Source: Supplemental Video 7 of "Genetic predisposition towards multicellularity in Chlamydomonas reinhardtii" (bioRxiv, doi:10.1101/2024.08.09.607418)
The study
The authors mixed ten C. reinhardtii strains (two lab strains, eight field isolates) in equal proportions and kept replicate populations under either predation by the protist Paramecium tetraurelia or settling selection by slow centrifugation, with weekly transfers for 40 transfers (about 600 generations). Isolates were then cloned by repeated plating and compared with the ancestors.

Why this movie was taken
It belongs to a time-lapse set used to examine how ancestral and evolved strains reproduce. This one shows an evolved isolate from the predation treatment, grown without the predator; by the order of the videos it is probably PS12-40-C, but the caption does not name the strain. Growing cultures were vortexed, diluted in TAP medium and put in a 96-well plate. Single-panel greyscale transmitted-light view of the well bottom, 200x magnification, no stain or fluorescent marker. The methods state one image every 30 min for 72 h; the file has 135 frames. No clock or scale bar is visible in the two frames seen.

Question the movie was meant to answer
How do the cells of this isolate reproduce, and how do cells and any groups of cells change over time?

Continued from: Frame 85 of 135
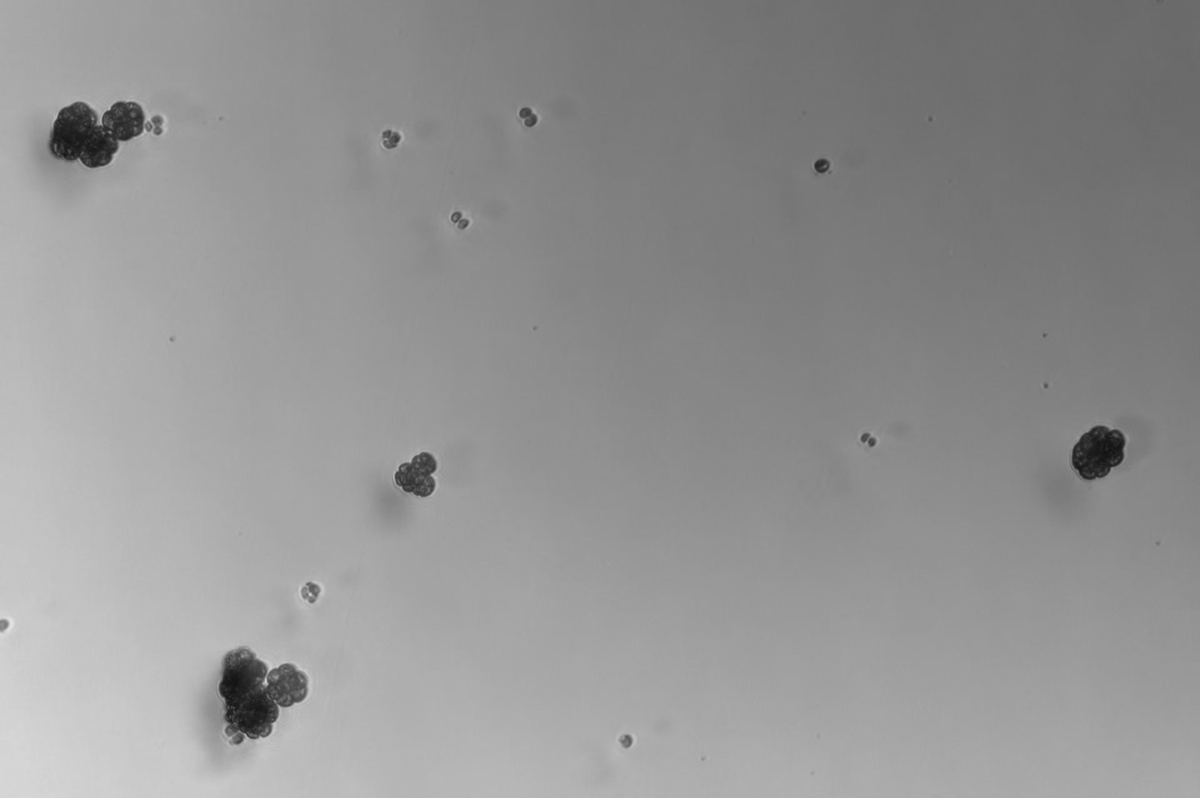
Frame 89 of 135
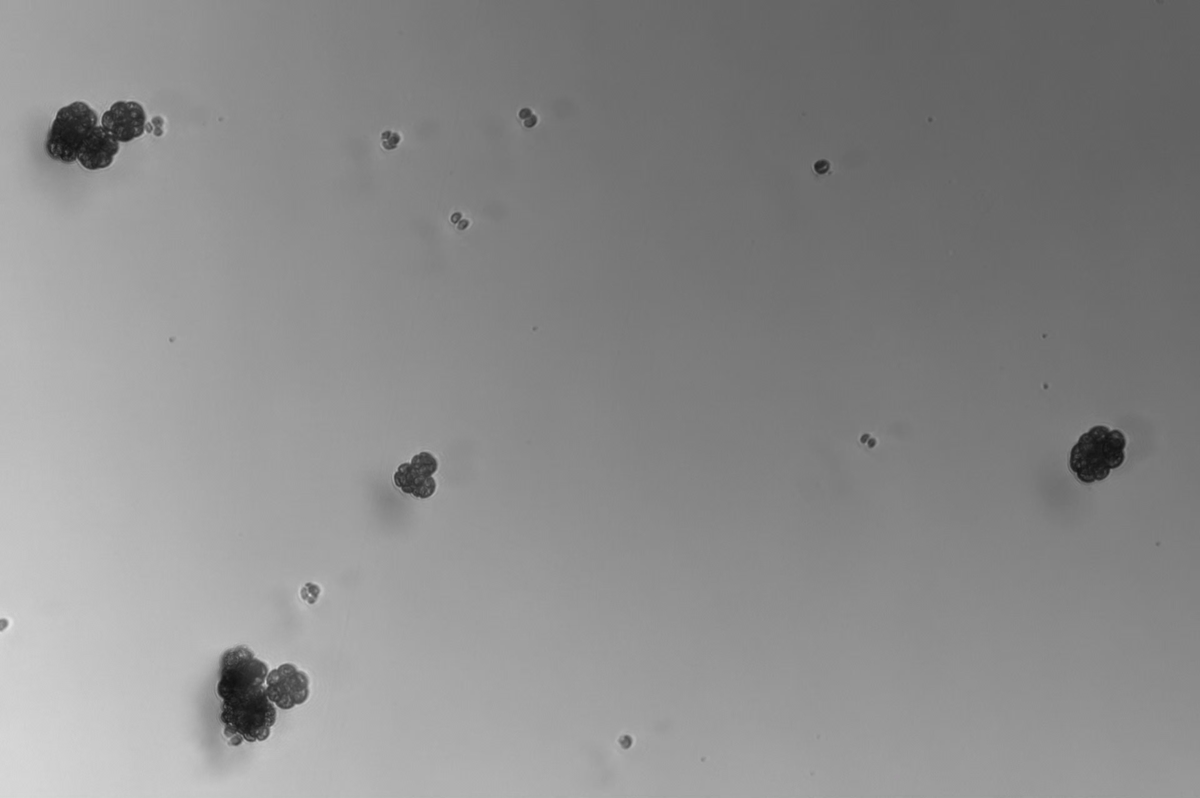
The families stay together and grow only slightly over these nominal two hours. The lone ball remains oblong and tightly packed, widening by at most a few percent, and its shape has not reversed, as it might if a brief roll had caused it. In the lower large cluster, the lowest lobe shifts slightly about midway, opening its gap to the side rosette and partly covering the pale pair at its tip. Growing cells probably slip against one another there, so the lobes seem to be held by a slightly flexible link rather than a rigid shell. No lobe detaches.

The middle cluster keeps all its daughters. Its left family was cleaved more than ten hours ago, so a normal wait before hatching is now an unlikely explanation, and retention after fission looks like a general trait of this isolate's dividing cells. The small lone dense cell and the pale groups still do not grow at about 44 hours.

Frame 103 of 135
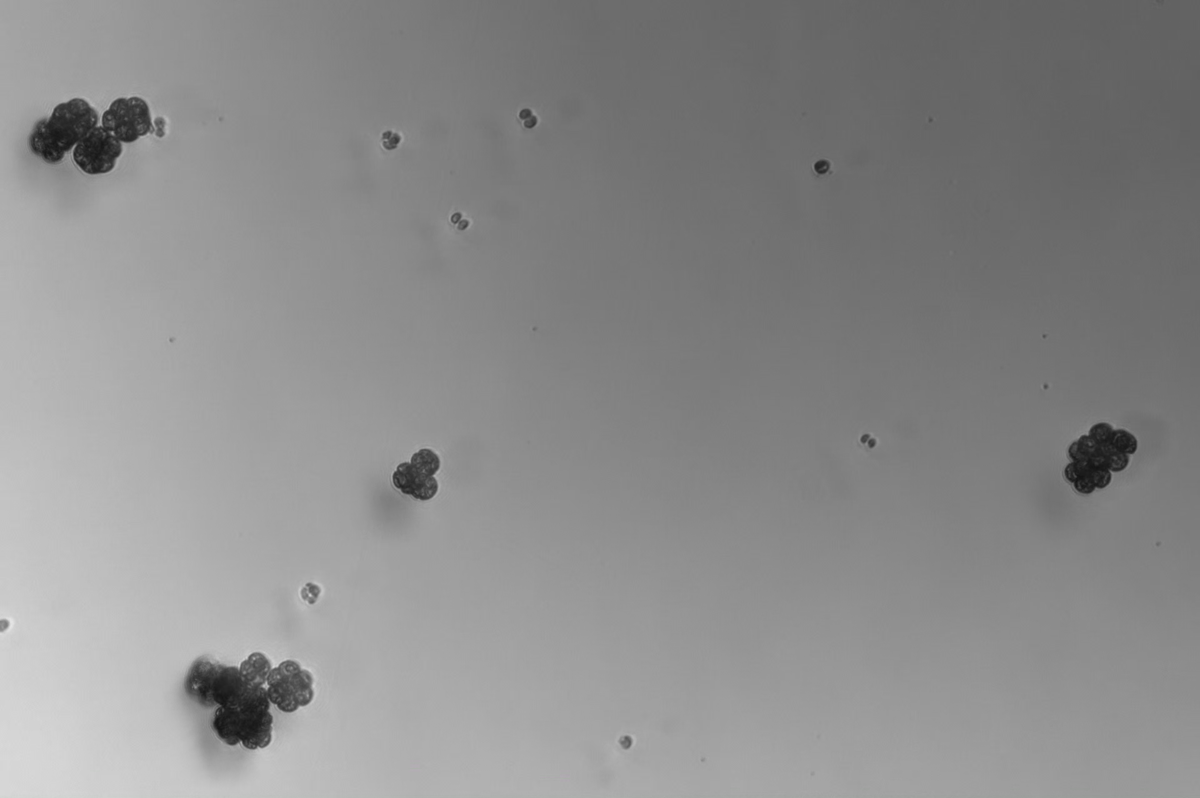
The retained families are loosening and rearranging without coming apart. In the lower large cluster, one family swings outward within a single nominal half hour, at about 47.5 hours, and exposes a smaller family behind it; after that it shifts only slowly. A sudden move after many hours of slow growth suggests that accumulated growth pressure stretched or broke part of a wall or matrix link, although toppling of a stacked lobe would look similar, since the outer lobe is out of focus.

The fourth family of the upper large cluster, already emerging from the stack, moves out more gradually until it lies clear of its neighbours, still attached. From about 48 hours the lone ball loosens into a bunch of about ten visible rounded cells with gaps between them. An intact mother wall can hardly enclose that shape, so sticky matrix or wall remnants probably now hold the daughters together.

No family visibly breaks free. The middle cluster stays tight and widens by about a tenth in these nominal seven hours, so its cells grow without loosening. The isolated pale groups and small lone dense cell remain unchanged at about 51 hours.

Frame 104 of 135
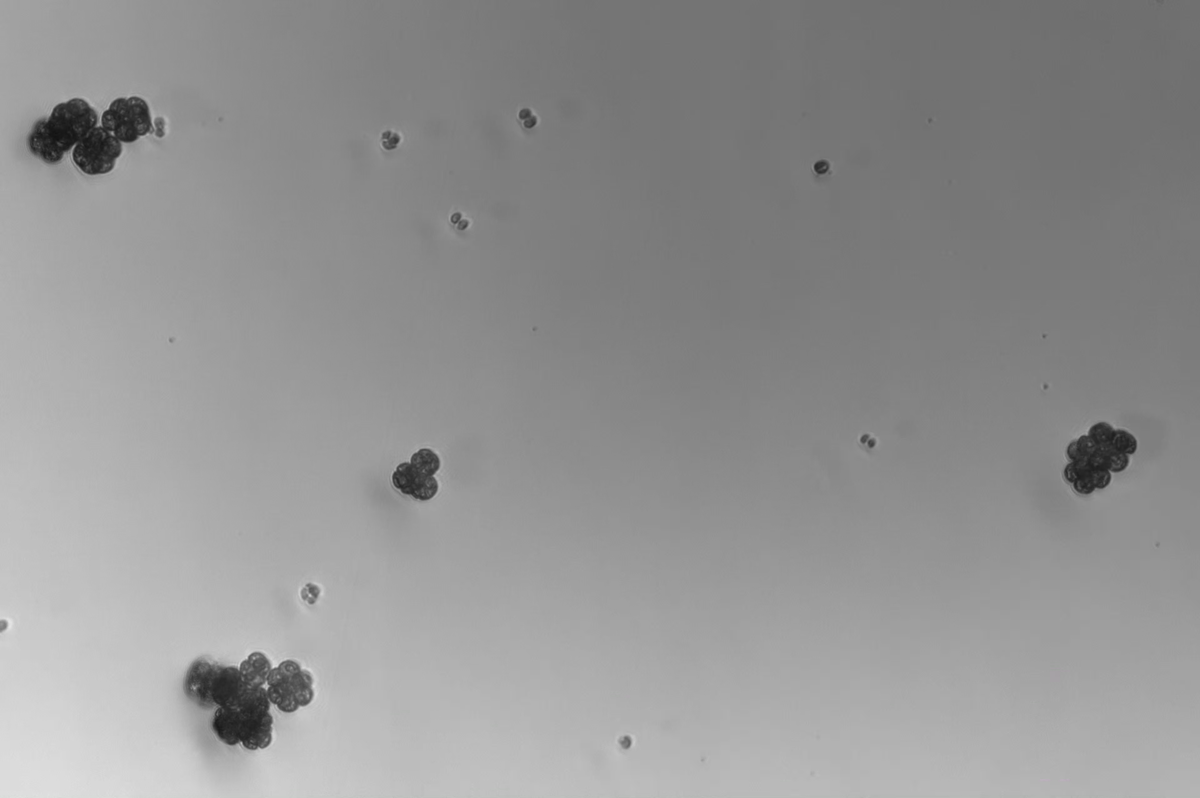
The system does not visibly change over this nominal half hour. The swung-out family in the lower large cluster, the four lobes of the upper one and the loosened bunch that grew from the lone ball all keep their new arrangement. The earlier rearrangements therefore look like brief slips to new resting positions, probably as strained links gave way, rather than the start of rapid disintegration.

The bunch's daughters stay in contact even with gaps between them, and none swims off. Stillness alone does not prove adhesion, because the isolated pale cells also stay put on the well bottom. Better evidence is that whole families have shifted as units without shedding cells, which fits retained wall remnants or sticky matrix, although neither is resolved here.

The middle cluster shows no further cleavage, and the pale groups and small lone dense cell remain unchanged at about 51.5 hours.

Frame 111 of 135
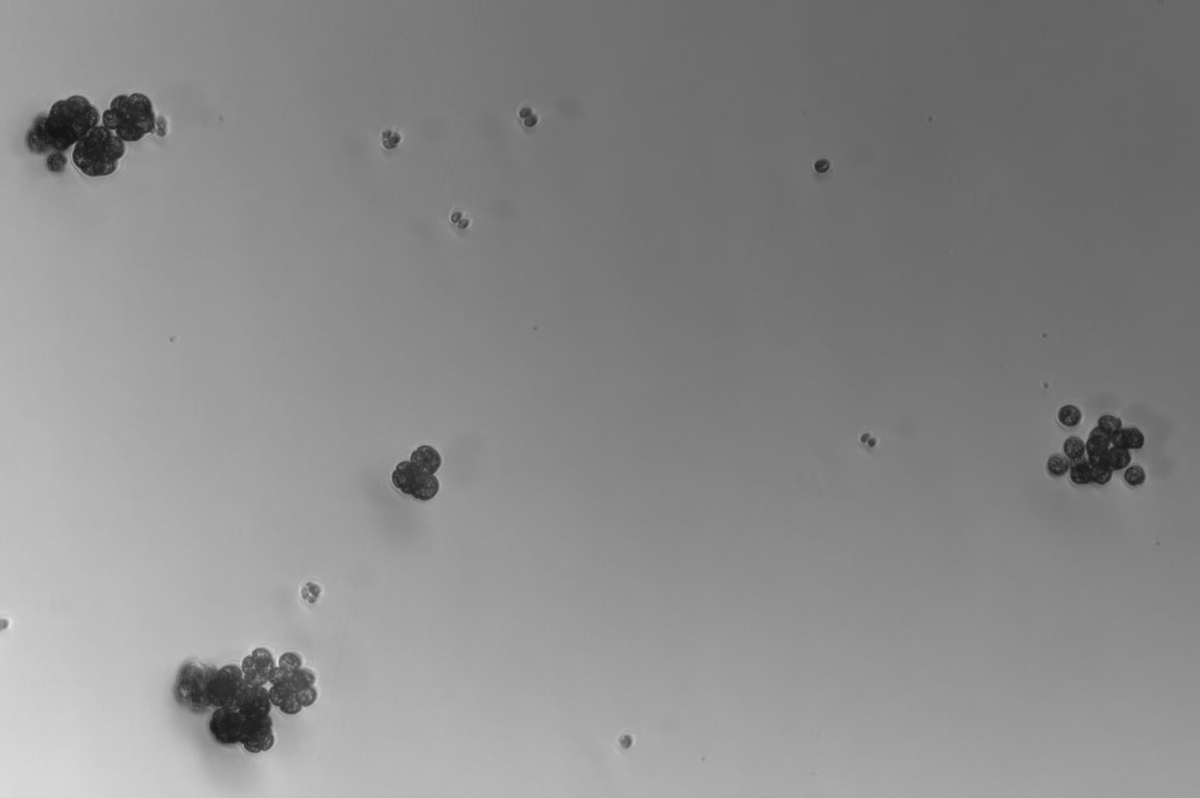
The oldest retained family is now coming apart, shedding cells singly. The bunch that grew from the lone ball first opens small gaps. Then, within about half an hour late in these nominal three and a half hours, two daughters separate on one side, and another soon follows on the opposite side. They stop within about one cell diameter without swimming off, so they probably lack working flagella or remain tethered by matrix too clear to see.

Retention here is therefore prolonged rather than permanent. These daughters stayed together for roughly 44 hours after fission and grew considerably. Probably their growth overstretched the last wall remnants or matrix, although late enzymatic digestion could also free them.

In the same half hour a single cell also emerges beside the outer lobe of the upper large cluster, and one rosette of the lower cluster loosens into distinct cells. The middle cluster, which cleaved later, stays compact, so release may depend on time or growth since fission. The pale groups remain unchanged at about 55 hours.

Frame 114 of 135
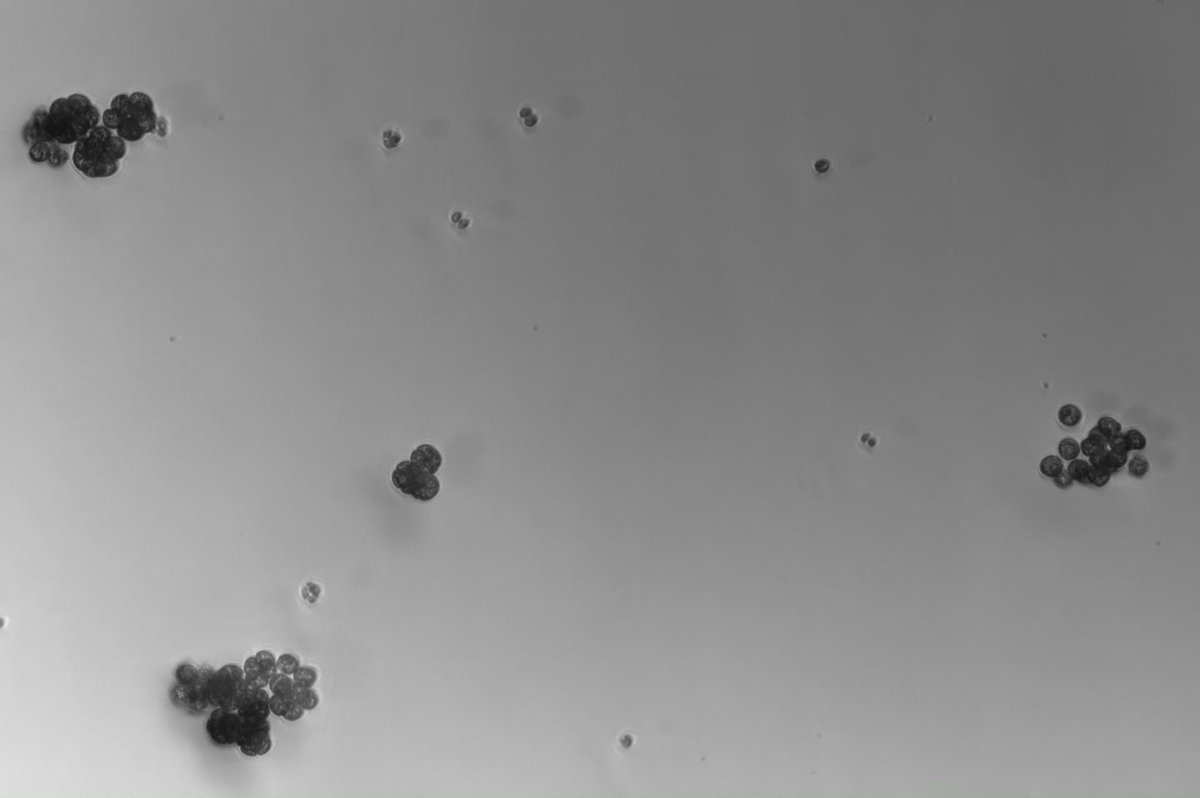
The older families keep coming apart cell by cell, and the same loosening now shows in all three of the groups with older families. Beside the outer lobe of the upper large cluster, a second cell appears within about half an hour, next to the one shed earlier. Both are about the same size, and the first has not shrunk, so this is probably a sister slipping out of the stacked, out-of-focus lobe rather than a division of the first. The newcomer looks lumpier, and may itself be starting to cleave, though blur leaves that open.

In the bunch from the lone ball, the daughters spread a little and another cell emerges at its edge. In the lower cluster, the loosened rosette opens slightly and a distinct cell appears in its outer family. Freed cells shift by about a diameter at most and none swims away, again suggesting weak tethering or absent working flagella. Sudden exposure after slow growth fits small links failing one by one better than a single wall-wide rupture, though no wall is resolved.

The later-cleaved middle cluster stays compact, and the pale groups remain unchanged at about 56.5 hours.

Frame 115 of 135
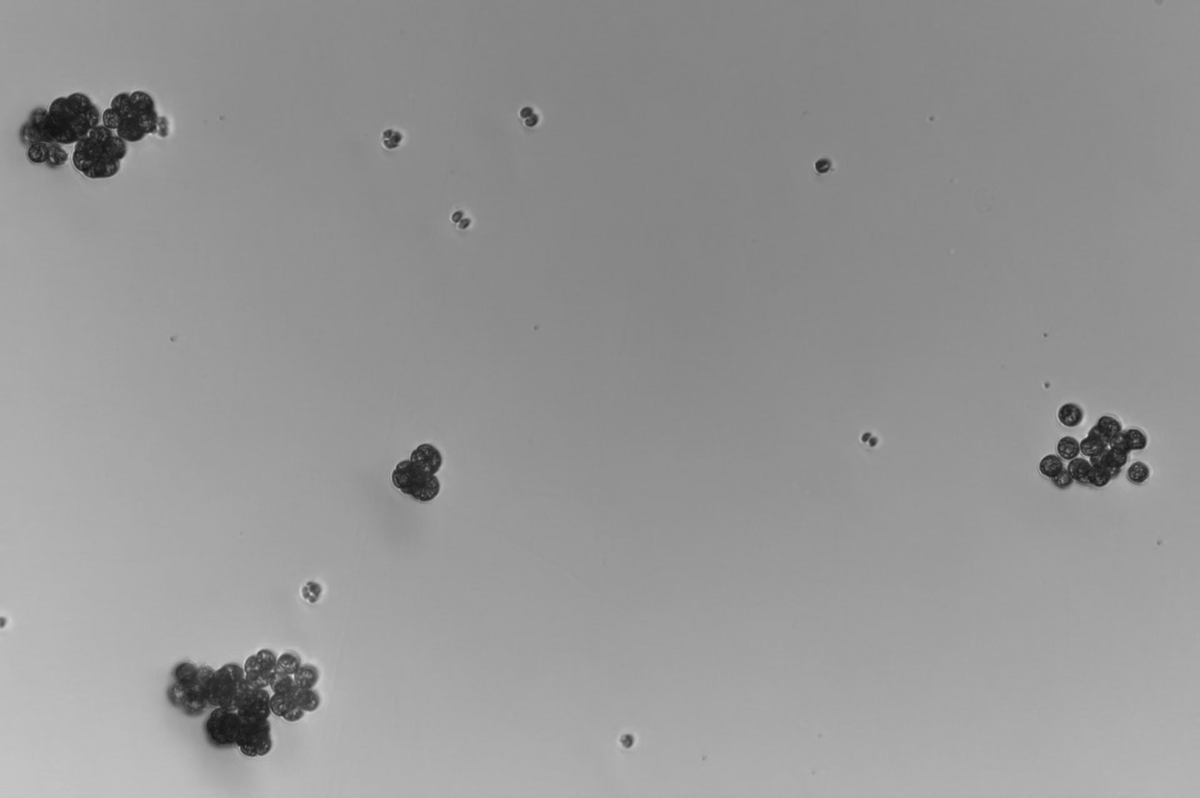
The shedding nearly pauses over this nominal half hour, with one freed cell still working loose. In the bunch from the lone ball, one daughter slides about a quarter to a third of its diameter farther from the family, while the other detached cells stay put. A lone outward slip fits a cell rolling or settling free after its last contact fails. Swimming would carry it far off, and swelling of the whole bunch should push its neighbours outward too.

The bunch's freed daughters are round, visibly undivided and larger than the small lone dense cell, so they probably grew well toward division size while still attached. Their crisper interiors come from sharper focus across the field, not from new cleavage. The lumpier of the two cells shed beside the upper large cluster is different: in sharper focus it shows an uneven, notched outline, so it has probably begun a second fission, although an overlapping neighbour could look similar.

Both large clusters keep their loosened families and shed cells, with no new release. The middle cluster stays compact, and the pale groups are unchanged at about 57 hours. Release therefore seems to come in separate small slips rather than a steady stream.

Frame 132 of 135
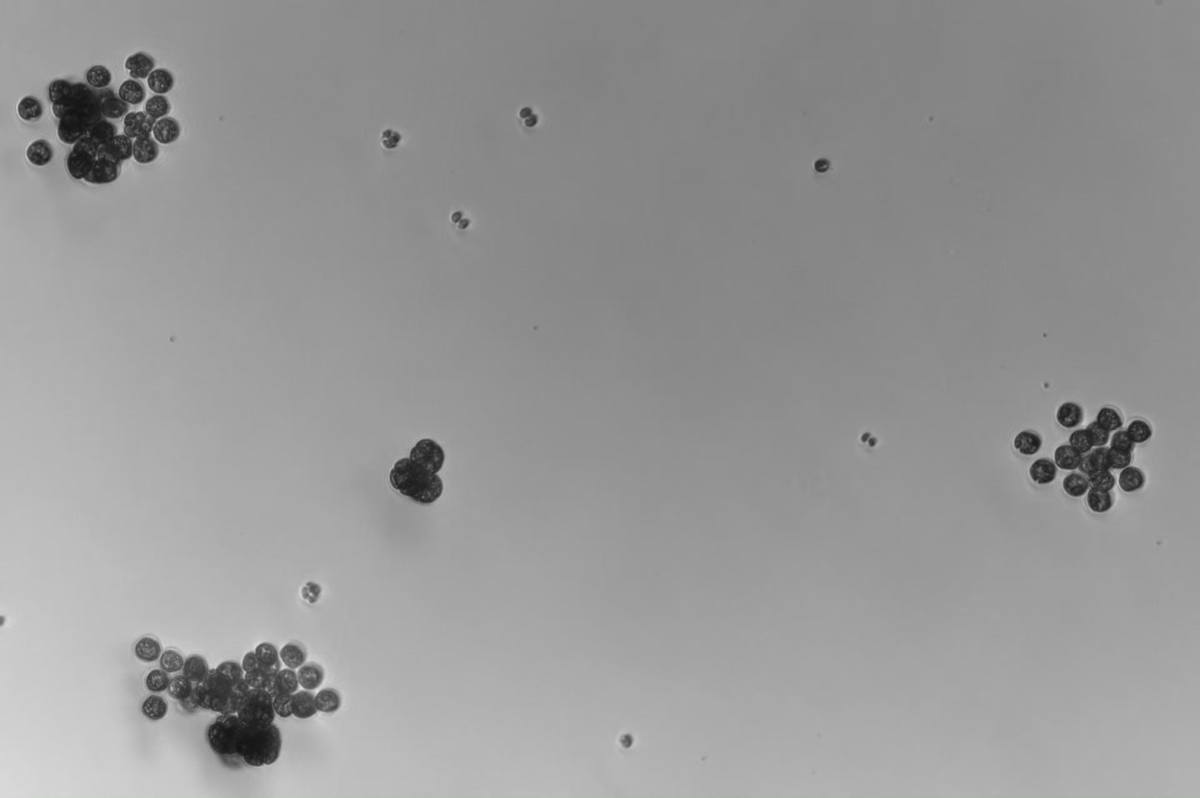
The older families now open in sudden steps, and some freed daughters begin their own fission. The bunch from the lone ball spreads within one nominal half hour, at about 63 hours. In the next half hour a lobe of the upper large cluster, compact until then, falls open into a patch of about eight round cells, and at 65.5 hours its outer family spreads too. The lower cluster's outer families loosen more gradually, with cells still close together. Release can therefore come in bursts; probably a shared wall or matrix fails once weakened by growth or enzymes.

Two cells of the upper patch, whole or barely furrowed when exposed, become lobed within about an hour and are rosettes by 65.5 hours, so the daughters had grown to division size by the time they came free. Notches in two of the bunch's freed cells do not deepen over more than two hours, which fits the open end of the cup-shaped chloroplast better than cleavage.

The spread bunch shows about 15 or 16 cells, which fits four rounds of division in one mother cell. Its daughters stay within a few diameters, so clonal groups break up locally without swimming. The later-cleaved middle cluster stays compact while widening by about an eighth, and the lower cluster's densest lobe also holds. The isolated pale groups are still unchanged.

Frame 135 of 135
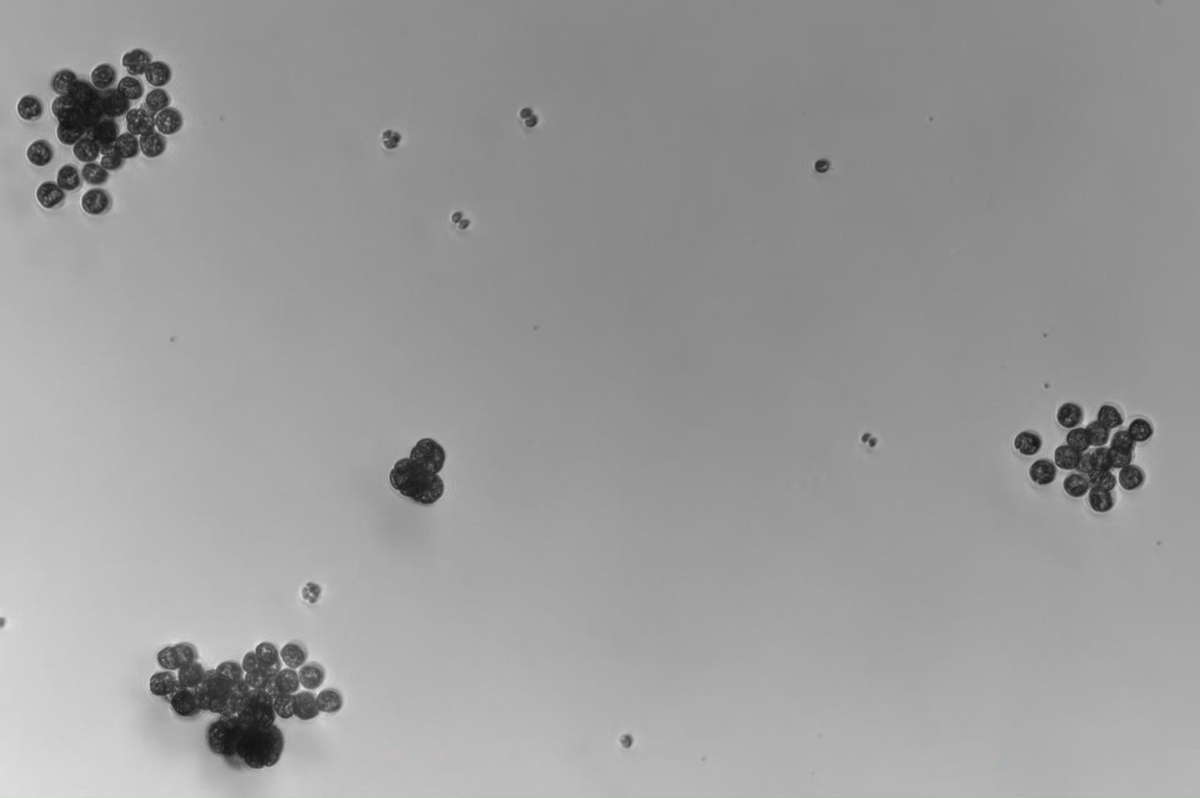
Another retained family opens suddenly, in the upper large cluster. Its lower knot stays compact until the final nominal half hour, then spreads into at least four large, rounded cells within about two cell diameters. Such an abrupt opening after long confinement again fits a shared wall or matrix giving way, with none swimming off. The two freed daughters that had cleaved there keep their small cells together as rosettes, so the next generation also starts in groups.

In the lower cluster, the outer family does the opposite: its outlying cells draw back together within the first half hour and stay there. They were probably still tethered, and either recoiled or rolled over as a unit; new adhesion is also possible.

The middle cluster remains compact. Its first family cleaved about 38 hours ago, close to the age at which the lone ball began to loosen, so it may simply not be due yet. The isolated pale groups never grew, so at about 67 hours this isolate's dividing cells show clonal, prolonged but temporary group life, with no visible assembly from separate cells.

